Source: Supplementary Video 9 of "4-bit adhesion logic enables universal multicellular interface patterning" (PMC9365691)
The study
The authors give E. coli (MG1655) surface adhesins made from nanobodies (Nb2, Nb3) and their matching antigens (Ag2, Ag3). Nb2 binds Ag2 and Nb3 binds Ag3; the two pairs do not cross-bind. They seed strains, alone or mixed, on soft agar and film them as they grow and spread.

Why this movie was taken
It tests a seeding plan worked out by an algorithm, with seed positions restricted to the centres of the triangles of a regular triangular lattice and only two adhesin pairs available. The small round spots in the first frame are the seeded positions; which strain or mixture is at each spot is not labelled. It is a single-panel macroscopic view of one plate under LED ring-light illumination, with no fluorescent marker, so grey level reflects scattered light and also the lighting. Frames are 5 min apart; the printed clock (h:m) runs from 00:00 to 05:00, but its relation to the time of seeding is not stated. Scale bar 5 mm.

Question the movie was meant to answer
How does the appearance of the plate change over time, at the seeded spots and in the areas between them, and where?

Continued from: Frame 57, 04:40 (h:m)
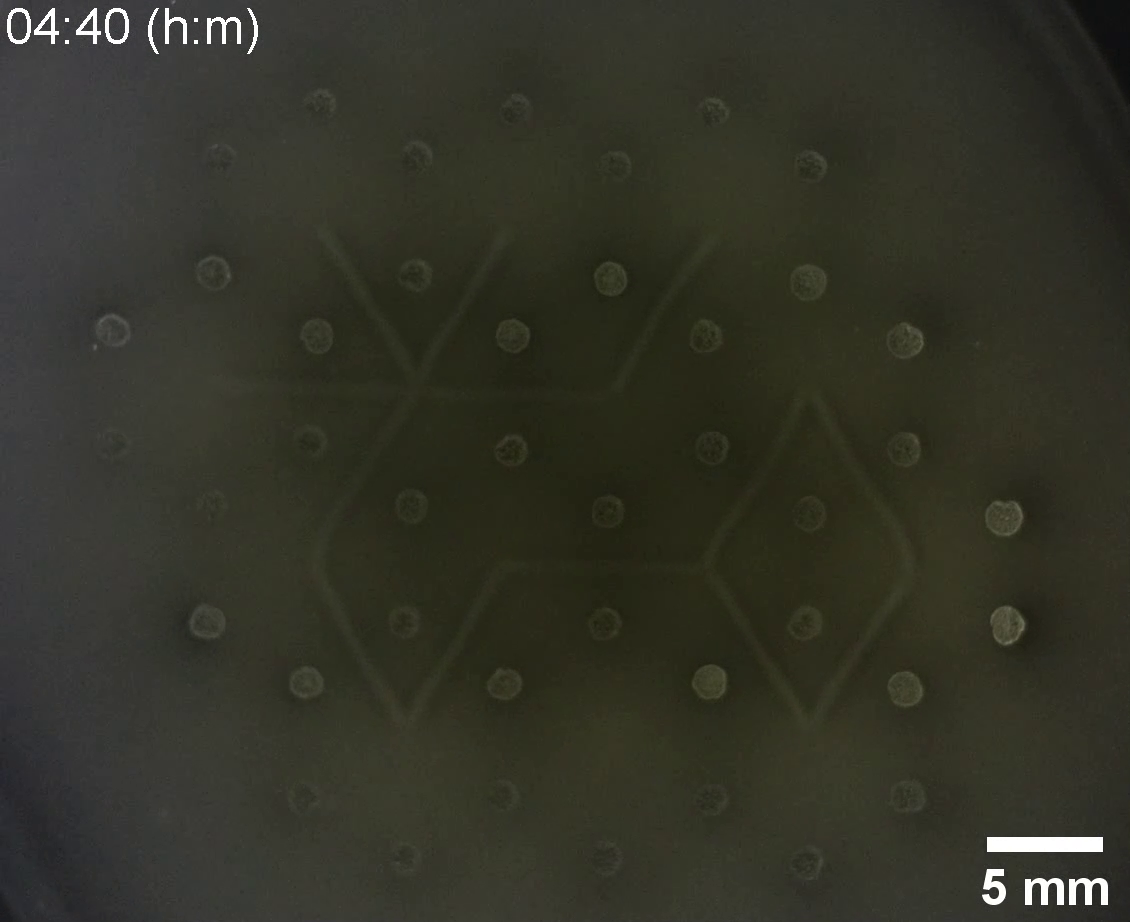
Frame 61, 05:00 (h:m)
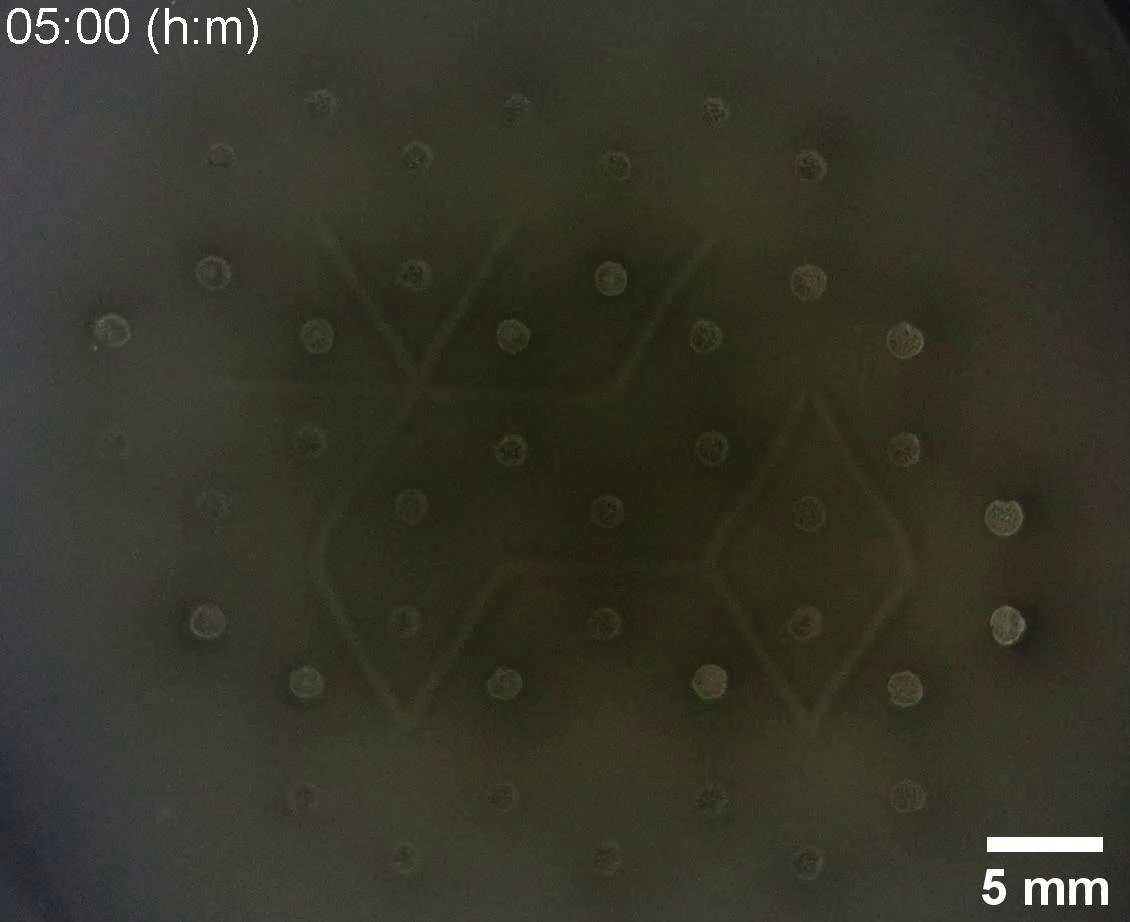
The bound cells hold the pattern they had already built: every boundary keeps its position and approximate width, no new one forms, and the three upper arms and the far-left arm still end at the same lattice points. The slight softening in the last frame affects lines and seeds alike, so it is probably an image-quality change and not clumps dispersing. Free cells are still spreading: at the upper right corner, the only place where the colony edge remains in view, the dense front keeps moving out and the third band behind it advances about 1.5 mm in 20 minutes. Arrest of the boundaries therefore does not reflect a general loss of motility, although cells in the older interior may have slowed.

The boundaries have kept their course for about 100 minutes, since 03:20. The simplest reading is that seed spacing set where swarms met, while surface identity decided which meetings left a mark. Nb-Ag bonds probably first trapped cells there; crowding, nutrient depletion or local loss of motility may now help keep them in place. The study's two-seed movie (Supplementary Video 1) supports this, since only complementary strains formed a line, but without strain labels here no particular Nb-Ag pair can be assigned to any boundary.

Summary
Motile *E. coli* populations grow, swarm and meet. Where neighbours carry complementary adhesins, Nb-Ag bonds probably trap cells in clumps that scatter more light. From 00:00 to about 01:00 the cells stayed in 42 seeded discs, which brightened, probably by growth. By 01:20 sparse pioneers were leaving every disc. These met from about 01:25 to 01:30 and had filled the unseeded lattice points by 01:50. A denser wave followed: its discs touched from about 02:05 and had almost merged by 02:20. A third, fainter band followed from about 02:35. Such successive bands also appear on the study's adhesion-free plate (Supplementary Video 1) and fit chemotactic waves.

Faint arcs appeared at about 02:30 to 02:35. They had straightened into a rhombus by 02:50, when most other boundaries were also traceable. The network's course was set by 03:20. Its contrast rose until about 04:00, fastest before 03:45, while the strips beside it darkened as if free cells were being captured. It then held its position to 05:00, with a slight softening in the last frame. Meanwhile the dense front kept advancing at roughly 4 to 5 mm per hour and was still moving where it remained in view at 05:00. Seed spacing therefore set where swarms met, and surface identity probably decided which meetings left a boundary.

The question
The movie shows clearly where and when the plate changed, but answers why only partly. The seeded spots brightened in place (00:00 to 01:00) and then diverged: by 02:40 the top and bottom rows and a few other seeds had nearly emptied, while many others stayed compact. Between seeds, cells filled the agar (01:20 to 02:40), and then lines about 0.5 mm wide formed midway between selected neighbours, at 13 of the 55 contacts. The frames from 02:40 to 04:00 show this, and 05:00 shows persistence. The result is a connected zigzag network with four open ends, joined to a rhombus at the right; its three horizontal segments are the faintest. In Supplementary Video 1, a sharp line formed between complementary strains and only a broad dim zone between non-complementary ones, which supports adhesion as the cause. Without strain labels or the intended design, this movie alone cannot say which pair made which line.

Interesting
1. Five boundaries meet at one left-interior lattice point ringed by six seeds, and the sixth contact is no brighter than contacts without lines. Two mutually binding types can give only an even number, so at least three surface identities probably surround it. If every seed held only one of Nb2, Ag2, Nb3 or Ag3, five in a row would force the same pair to alternate and the sixth contact to bind too, so at least one seed there is probably a mixture. I am fairly confident, if a line means binding. Seeding that ring with labelled strains, omitting one adhesin at a time, would test this.

2. Visible boundaries lag first contact by roughly an hour for the pioneers, and by about 25 to 30 minutes for the dense wave at the earliest lines, longer elsewhere. Supplementary Video 1 shows a similar order, with its line appearing after the dense fronts meet and not when the pioneers do. Aggregates may need a threshold density or time to grow, or small early clumps may escape detection. I am fairly confident of the lag, but not of its cause. Two-colour microscopy at one interface, with varied inoculum, could separate these.

3. Several compact seeds, especially the far-right pair, two at the left and the row of compact seeds nearest the bottom, are surrounded by darker zones at 04:00 to 05:00. Similar zones develop around single-strain seeds on the adhesion plate of Supplementary Video 1, so a sticky mixture in the seed is not required. Cells there could be depleted by nutrient loss, chemotaxis or capture, but lighting could contribute. My confidence is low. Local cell counts, fluorescent strains and non-motile or non-adhesive seeds would help.

